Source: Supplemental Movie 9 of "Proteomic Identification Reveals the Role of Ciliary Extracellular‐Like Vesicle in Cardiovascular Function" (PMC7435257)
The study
The authors study a vesicle-like swelling on primary cilia, which they call the ciliary extracellular-like vesicle (cELV). From proteomics of isolated cilia they chose five membrane proteins and knocked down their genes in cultured cells, zebrafish and mice.

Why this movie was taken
It belongs to the zebrafish screen of these genes. Live transmitted-light views, with no fluorescent marker, show the head, heart region and yolk of one fish per panel. Eight panels in two rows; top: Scramble (control), BMPR2A, BMPR2B, TFRC; bottom: TFRC (a second panel), F11R, PTPRS, PGRMC2. Knockdown is by morpholino; BMPR2A and BMPR2B are the two zebrafish forms of BMPR2. The file also contains drawings by the authors in the same layout, with red arrows for blood flow and the heart in yellow and green; in the related figure yellow marks the ventricle and green the bulbus arteriosus. Each live panel has its own clock in seconds, reading about 7.0 to 7.6 s at the end. Exact age (the related figure uses 48 and 72 h after fertilization), frame rate and scale are not given.

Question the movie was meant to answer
How is the heart positioned relative to the body midline in control and knockdown fish?

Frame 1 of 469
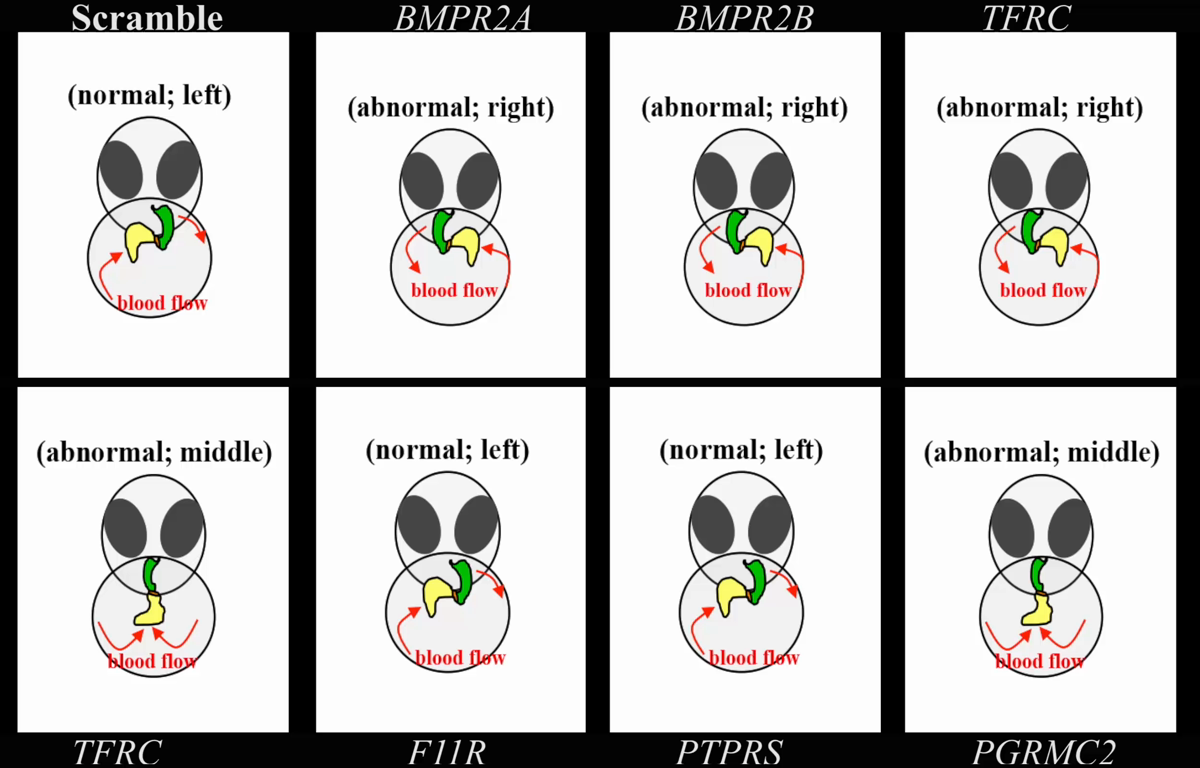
The zebrafish embryonic heart begins as a midline tube that is pushed off centre and loops, so that blood returning over the yolk passes through atrium and ventricle and leaves by the bulbus arteriosus. In other work, the side is set much earlier: motile cilia in Kupffer's vesicle drive a directional fluid flow, which biases Nodal signalling to the left lateral plate mesoderm and directs cardiac jogging and looping. A heart on the opposite side or in the midline can therefore record a failure of cilia, of flow sensing, of downstream signalling or of the midline barrier. The experiment asks whether losing each cELV candidate protein disturbs that choice; BMPR2 could also act through BMP signalling in the heart field itself.

No living heart is visible yet. This frame holds the authors' drawings, which are their interpretation: control, F11R and PTPRS hearts are "left", BMPR2A, BMPR2B and one TFRC heart are mirrored to the "right", and the other TFRC heart and PGRMC2 lie straight in the "middle". The two TFRC outcomes would fit randomised rather than simply reversed sidedness, though two fish cannot establish that. No atrium is separately coloured, and whether "left" means the fish's or the viewer's left depends on the viewing side, which is unstated.

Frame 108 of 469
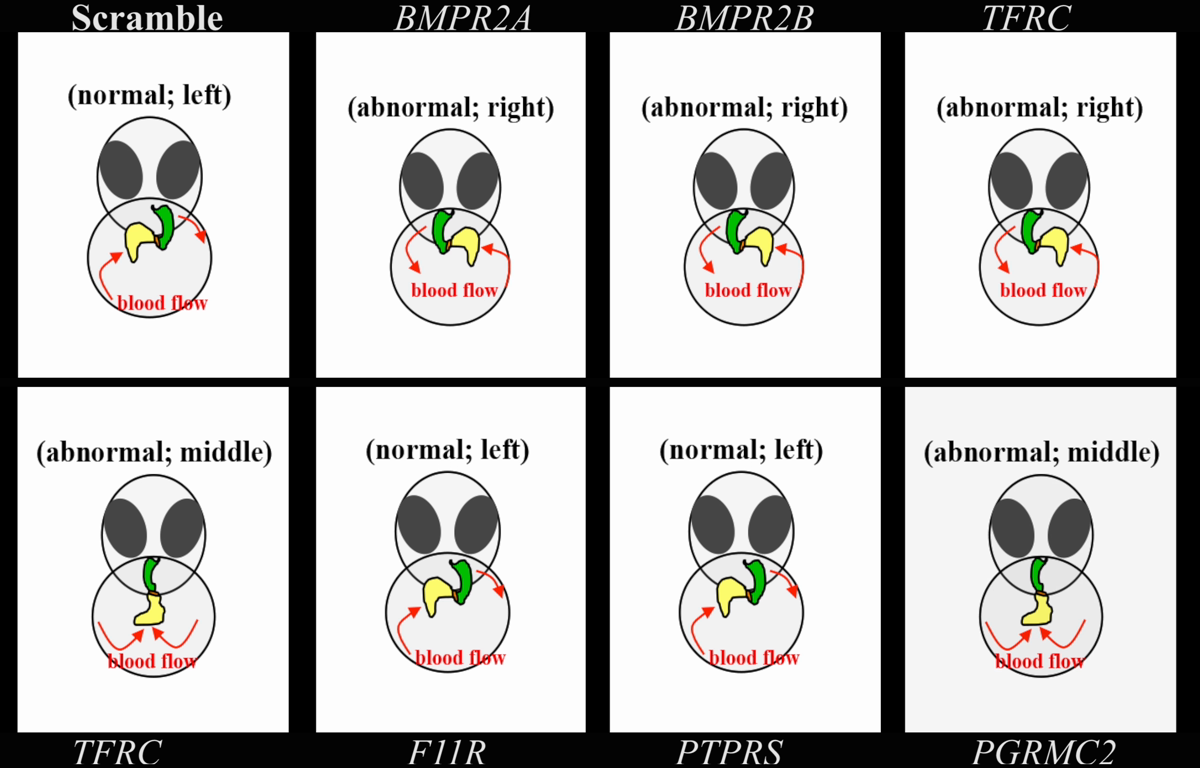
No living heart has appeared yet, so this interval shows nothing about how any fish's heart beats or lies. The drawings keep the same positions, and the slight dimming of the PGRMC2 panel is probably the start of a transition to the live view, not a biological change.

The drawings do make predictions the live hearts can test. In the left and right classes, blood approaches from the ventricle's side and is drawn leaving on the bulbus side, so a true mirror reversal should swap the whole route as well as the ventricle's position. In the middle class, blood converges from both sides onto a ventricle in line with the bulbus, as expected if the tube failed to jog or loop sideways. Inflow from both sides would be weak evidence alone, because zebrafish normally have paired common cardinal veins over the yolk. These veins feed the atrium, which is not drawn separately.

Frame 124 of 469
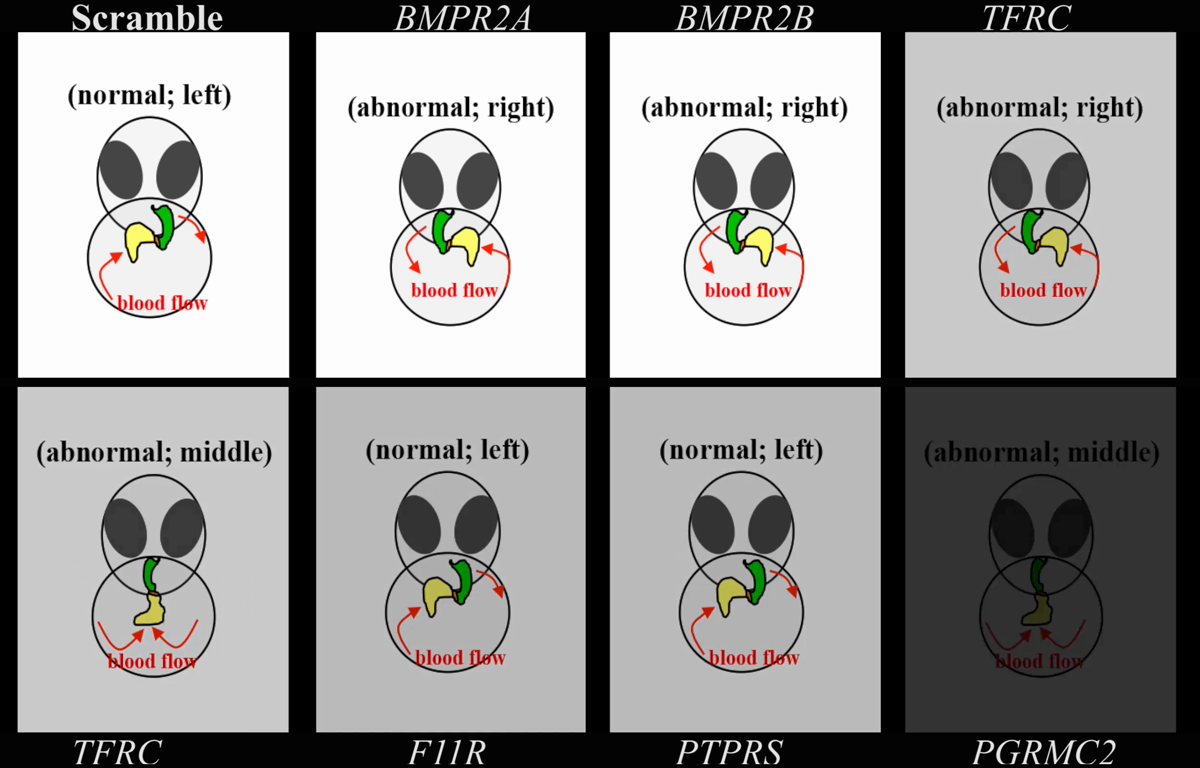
No heart has been shown alive yet, so the knockdowns still cannot be judged. The drawn ventricle and bulbus keep the same place in every fish while the drawings darken, PGRMC2 first, then the lower-row TFRC, F11R and PTPRS panels and the upper TFRC panel. This supports the earlier reading of a fade between drawing and live view. Because the panels fade at different times, the fish are probably not aligned in time, and a difference in beat phase between panels would mean nothing.

When the hearts appear, the order of contraction should help identify the undrawn atrium. In a normal zebrafish embryo, the atrium contracts first, the ventricle follows after a short delay, and blood then enters the bulbus, which expands passively. Following that sequence would separate a truly mirrored loop from a normal heart seen in a tilted fish, provided the eyes and yolk show where the midline lies.

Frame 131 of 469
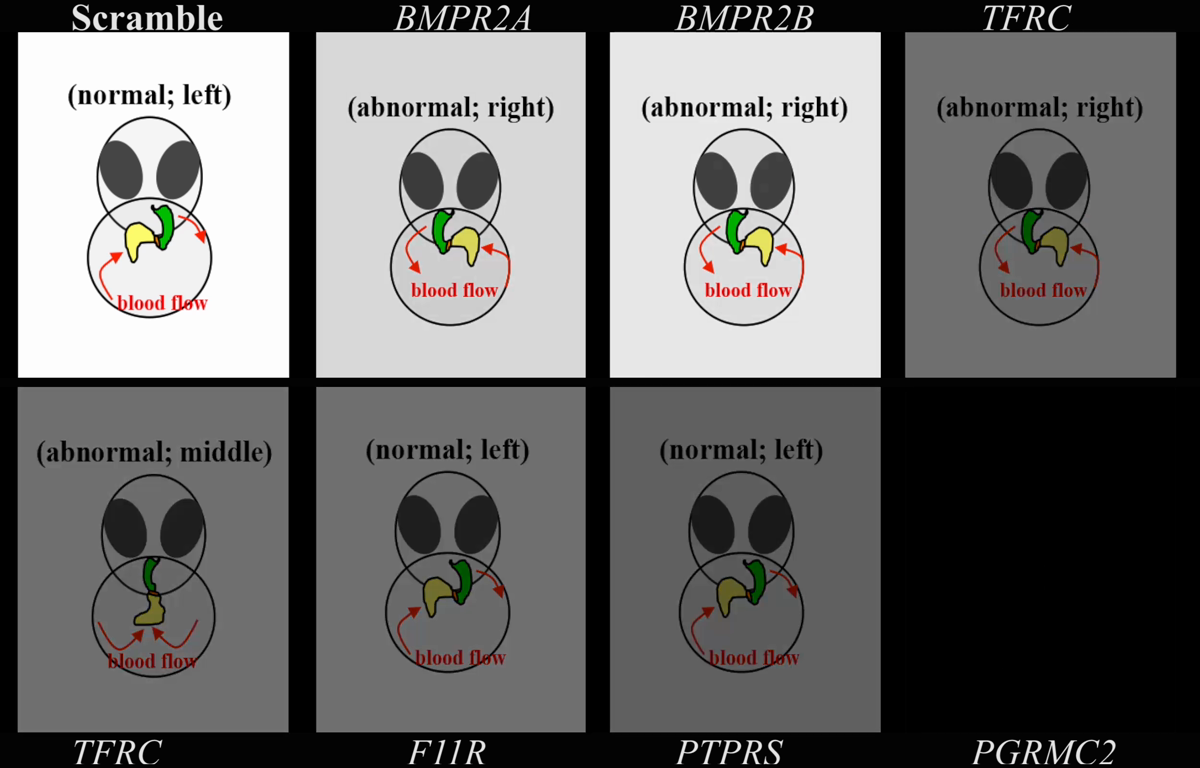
No heart has been shown alive yet, so this interval adds nothing about how any knockdown fish's heart lies or beats. The PGRMC2 drawing has gone completely dark and the BMPR2A and BMPR2B drawings have begun to fade, while the control is unchanged. This fits the staggered transition already described, and the drawn hearts keep their assigned sides.

PGRMC2 will probably be the first living heart to appear, and its "middle" label needs a careful test. In other zebrafish work, loss of left-sided Nodal signalling often leaves the heart tube near the midline, and looping then depends partly on processes within the heart itself. General developmental delay is another possibility, because a younger heart is still a nearly straight tube; morpholino toxicity can cause such delay. A small head, weak eye pigment or swelling around the heart would favour delay or toxicity over a specific loss of sidedness.

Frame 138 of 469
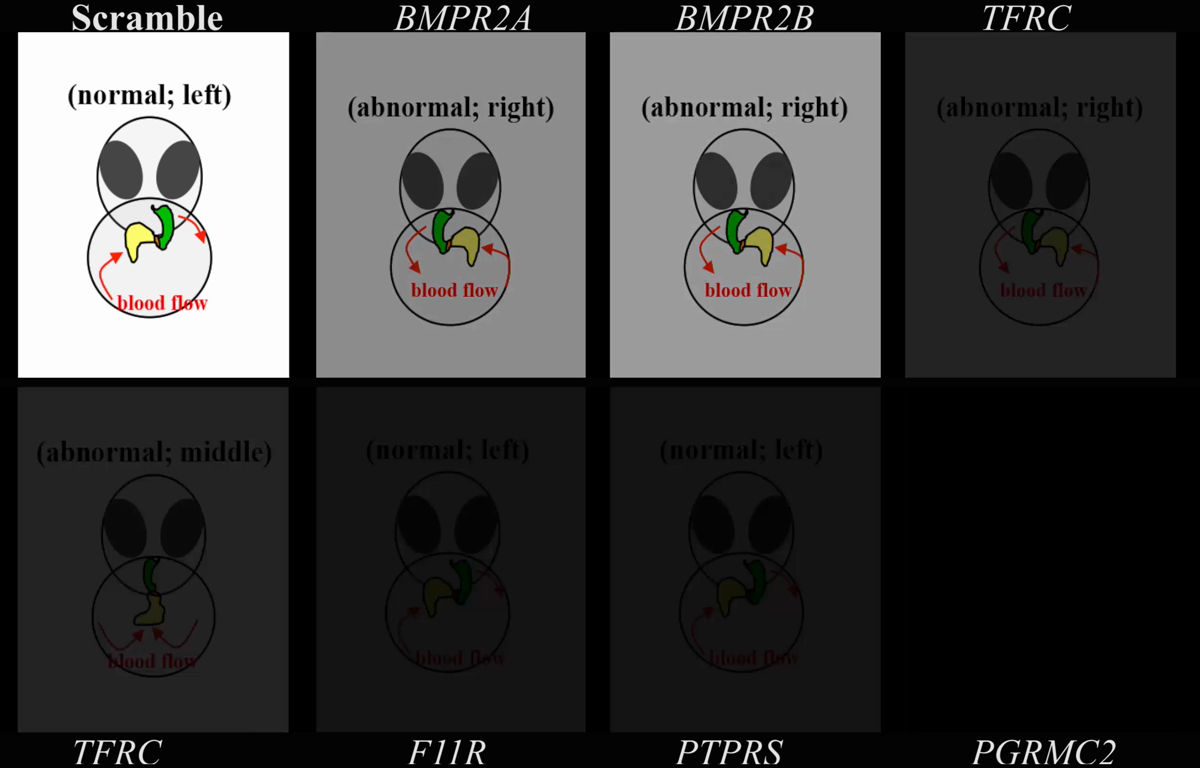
No living heart is visible yet, so this interval says nothing about how any fish's heart beats or lies. The drawings keep their assigned sides as they darken, with only the control unchanged, and PGRMC2 remains blank, so whether it will be the first live heart is still open.

TFRC needs one caution before its fish appear. It encodes the transferrin receptor, which carries iron into cells, and in other zebrafish work, loss of the red-cell form, *tfr1a*, leaves pale, haemoglobin-poor erythrocytes. With no fluorescent marker, the blood route is read from moving red cells, so faint flow in a TFRC fish could reflect anaemia rather than a misplaced heart. Chamber position and contraction order would then be safer evidence. Likewise, a "normal" F11R or PTPRS heart would not show that the protein is dispensable, because knockdown may be incomplete or a related gene may compensate.

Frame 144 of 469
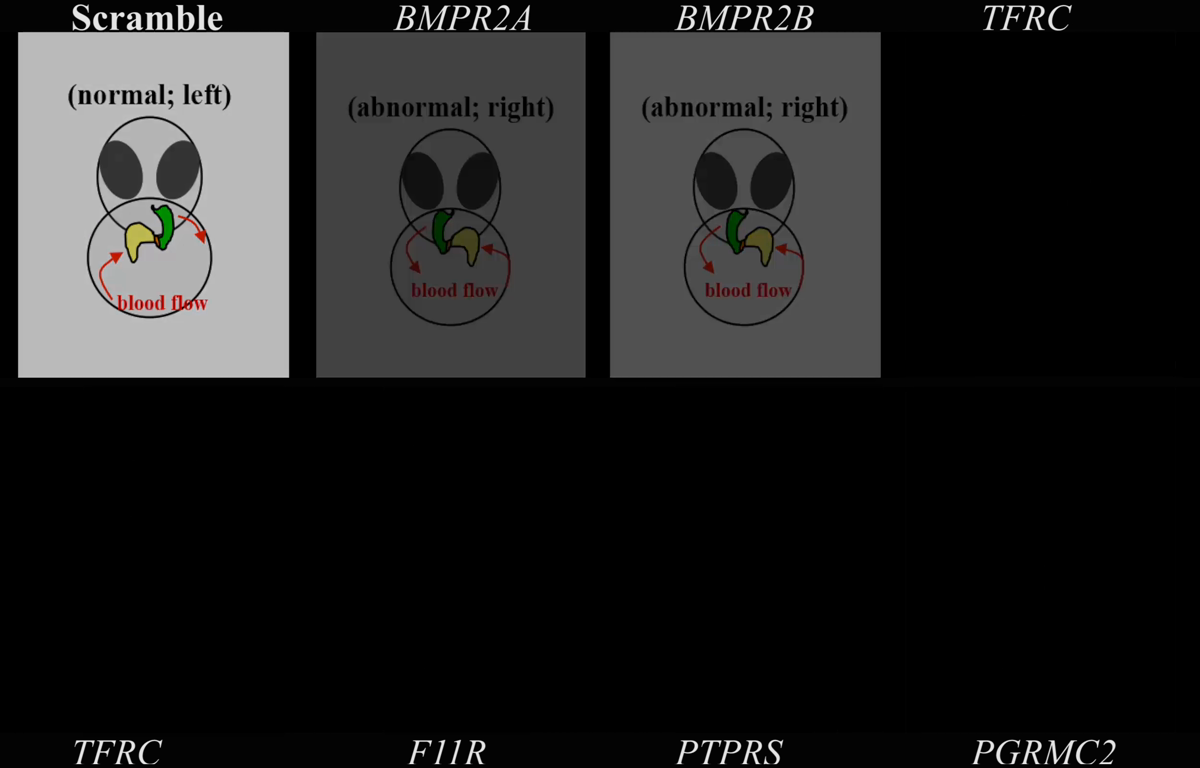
No living heart is visible yet, so this interval shows nothing about how any fish's heart beats or lies. The drawings of both TFRC fish, F11R and PTPRS have joined PGRMC2 in darkness, while the control has now begun to fade too. The BMPR2A and BMPR2B hearts are still drawn on the side opposite the control.

That shared drawn outcome suggests, if the live hearts confirm it, that neither BMPR2 form fully replaces the other. In other zebrafish work, knockdown of these receptors also disturbs left-right asymmetry, and BMP signalling helps maintain the midline barrier and sided gene expression. A reversed heart would therefore not by itself point to the cilium. Strong BMP loss also dorsalizes the embryo, distorting the whole body, so a well-proportioned head and yolk around a reversed heart would argue for a milder, more specific effect on sidedness.

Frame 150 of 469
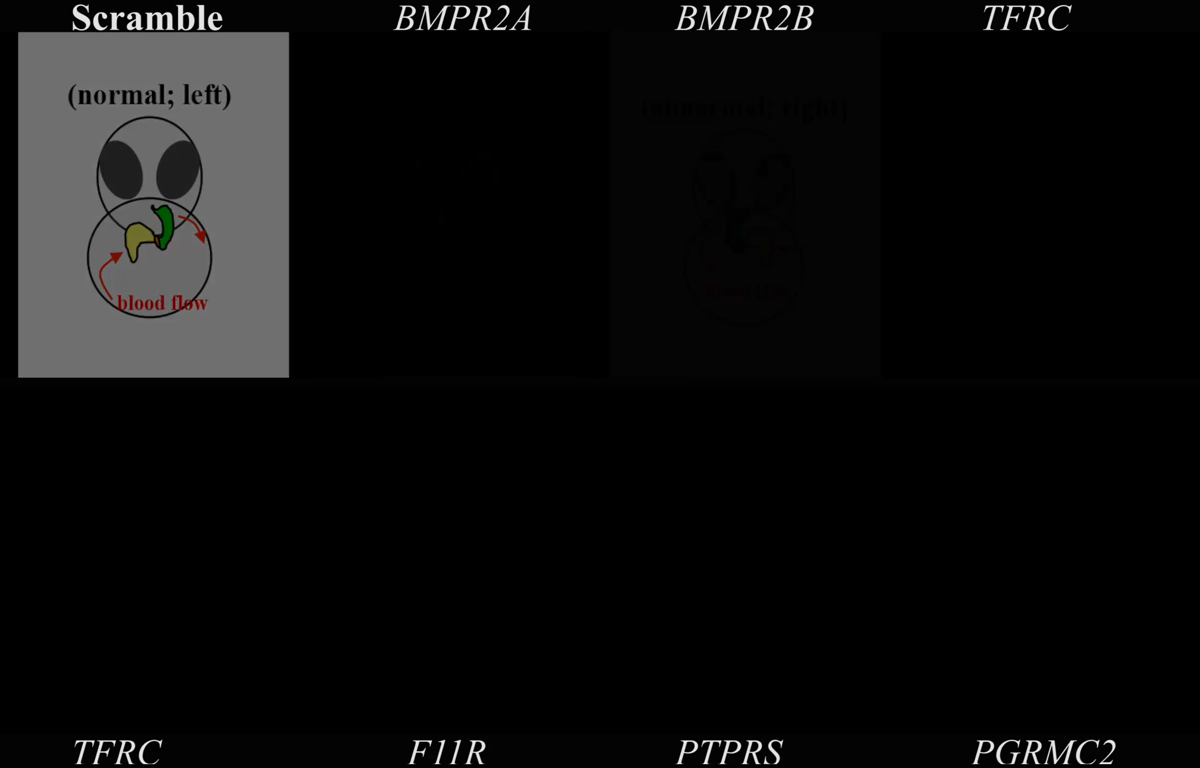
No living heart is visible yet, so this interval gives no evidence about beating or position in any fish. The BMPR2A drawing has now gone dark, BMPR2B is almost gone, and only the control heart is still clearly drawn, with its ventricle and bulbus unchanged.

That control drawing raises a question for the live view. In a normally looped zebrafish heart, the ventricle lies toward the fish's right and the atrium, which receives the venous blood, toward its left. The drawn ventricle would fit this if the fish is seen from its belly, and "left" would then mean the viewer's left. However, inflow is drawn arriving on the ventricle's own side, whereas the normal atrium should be on the other side. The drawing may simply omit the atrium's path, or the yellow chamber may partly represent the atrium. The control's contraction order should help decide, and it must be settled before any knockdown heart is called reversed.

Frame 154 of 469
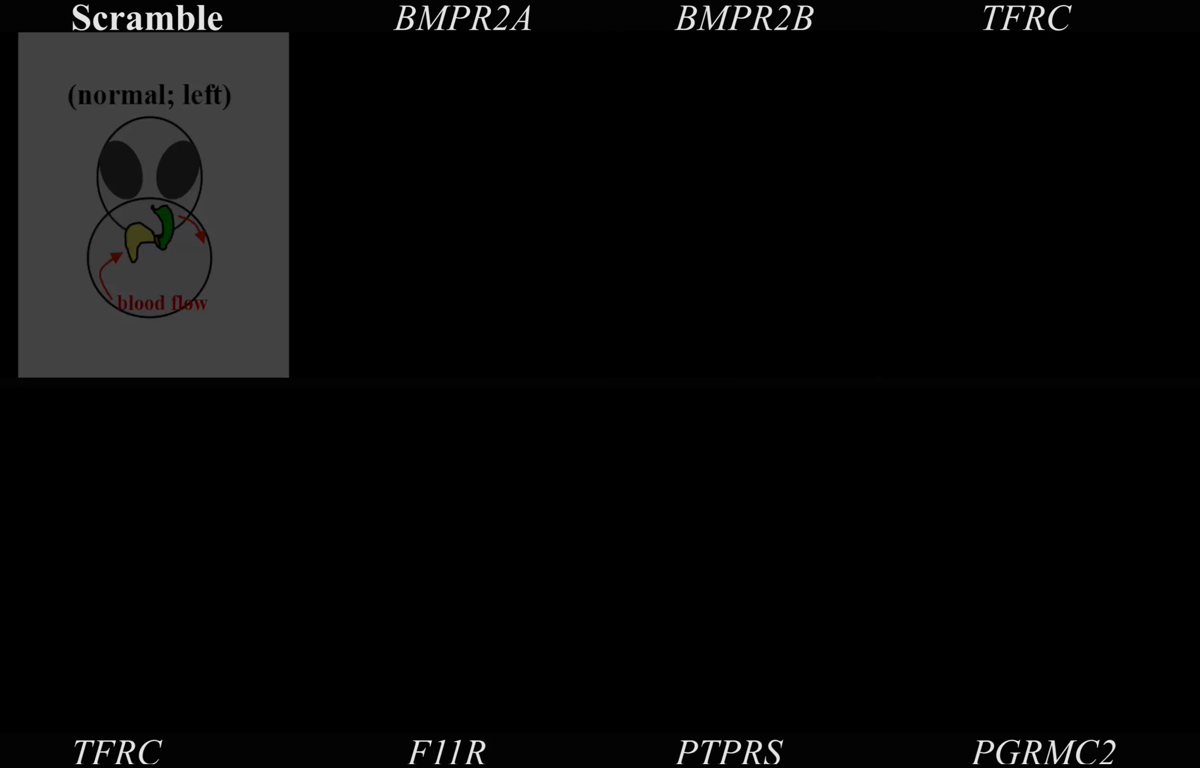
No living heart is visible yet, so this interval says nothing about how any fish's heart beats or lies. All seven knockdown drawings are now dark, and only the control drawing remains, dimming steadily with its ventricle and bulbus unchanged. No live view has followed in any panel, so the transition suggested earlier is still unconfirmed.

One limit will remain even if the live hearts match the drawings. A morpholino injected into the early embryo lowers the protein throughout the body, so a displaced heart alone cannot show whether the protein acted in Kupffer's vesicle, in the lateral plate mesoderm or in the heart muscle itself. In other zebrafish work, Nodal gene expression in the lateral plate and the side of the liver and pancreas help separate these: an early cilia or flow defect usually disturbs several organs, whereas a heart-specific defect tends to leave gut sidedness normal.

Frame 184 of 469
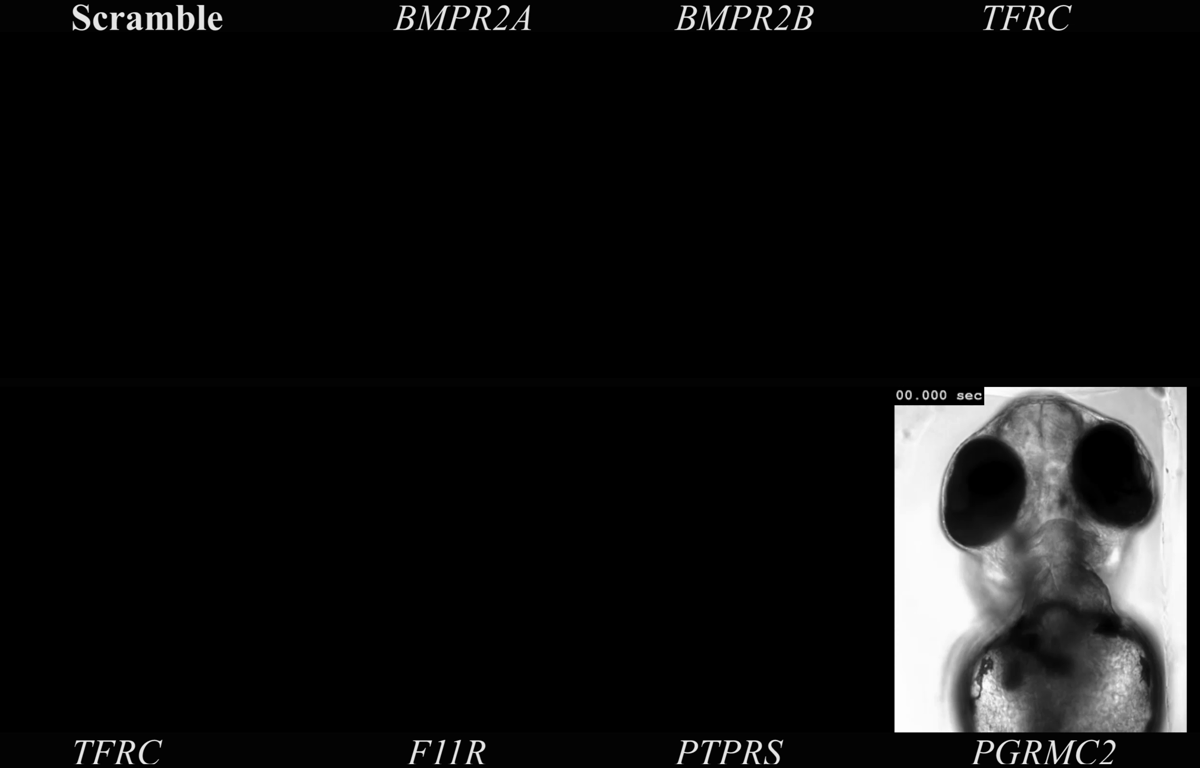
The PGRMC2-knockdown fish is the first shown alive, as predicted, with its clock at 0.000 s. Its eyes are densely pigmented and similar in size, and its head is well formed in front of a rounded yolk. These features argue against a severe developmental delay or strong general toxicity, which would have been an easy explanation for a heart still near the midline. They do not exclude a milder delay, since the fish's age is not given.

The heart should lie between the throat and the front of the yolk. A rounded, paler area there sits near the midline, flanked by dark patches that are probably melanophores, and it may be part of the heart. A single still cannot separate chamber from overlying tissue or show contraction order, so "middle" remains untested. No large clear swelling is obvious around the heart. The two eyes are not quite level, so the head is slightly turned or tilted, and a small sideways offset of the heart should be read cautiously.

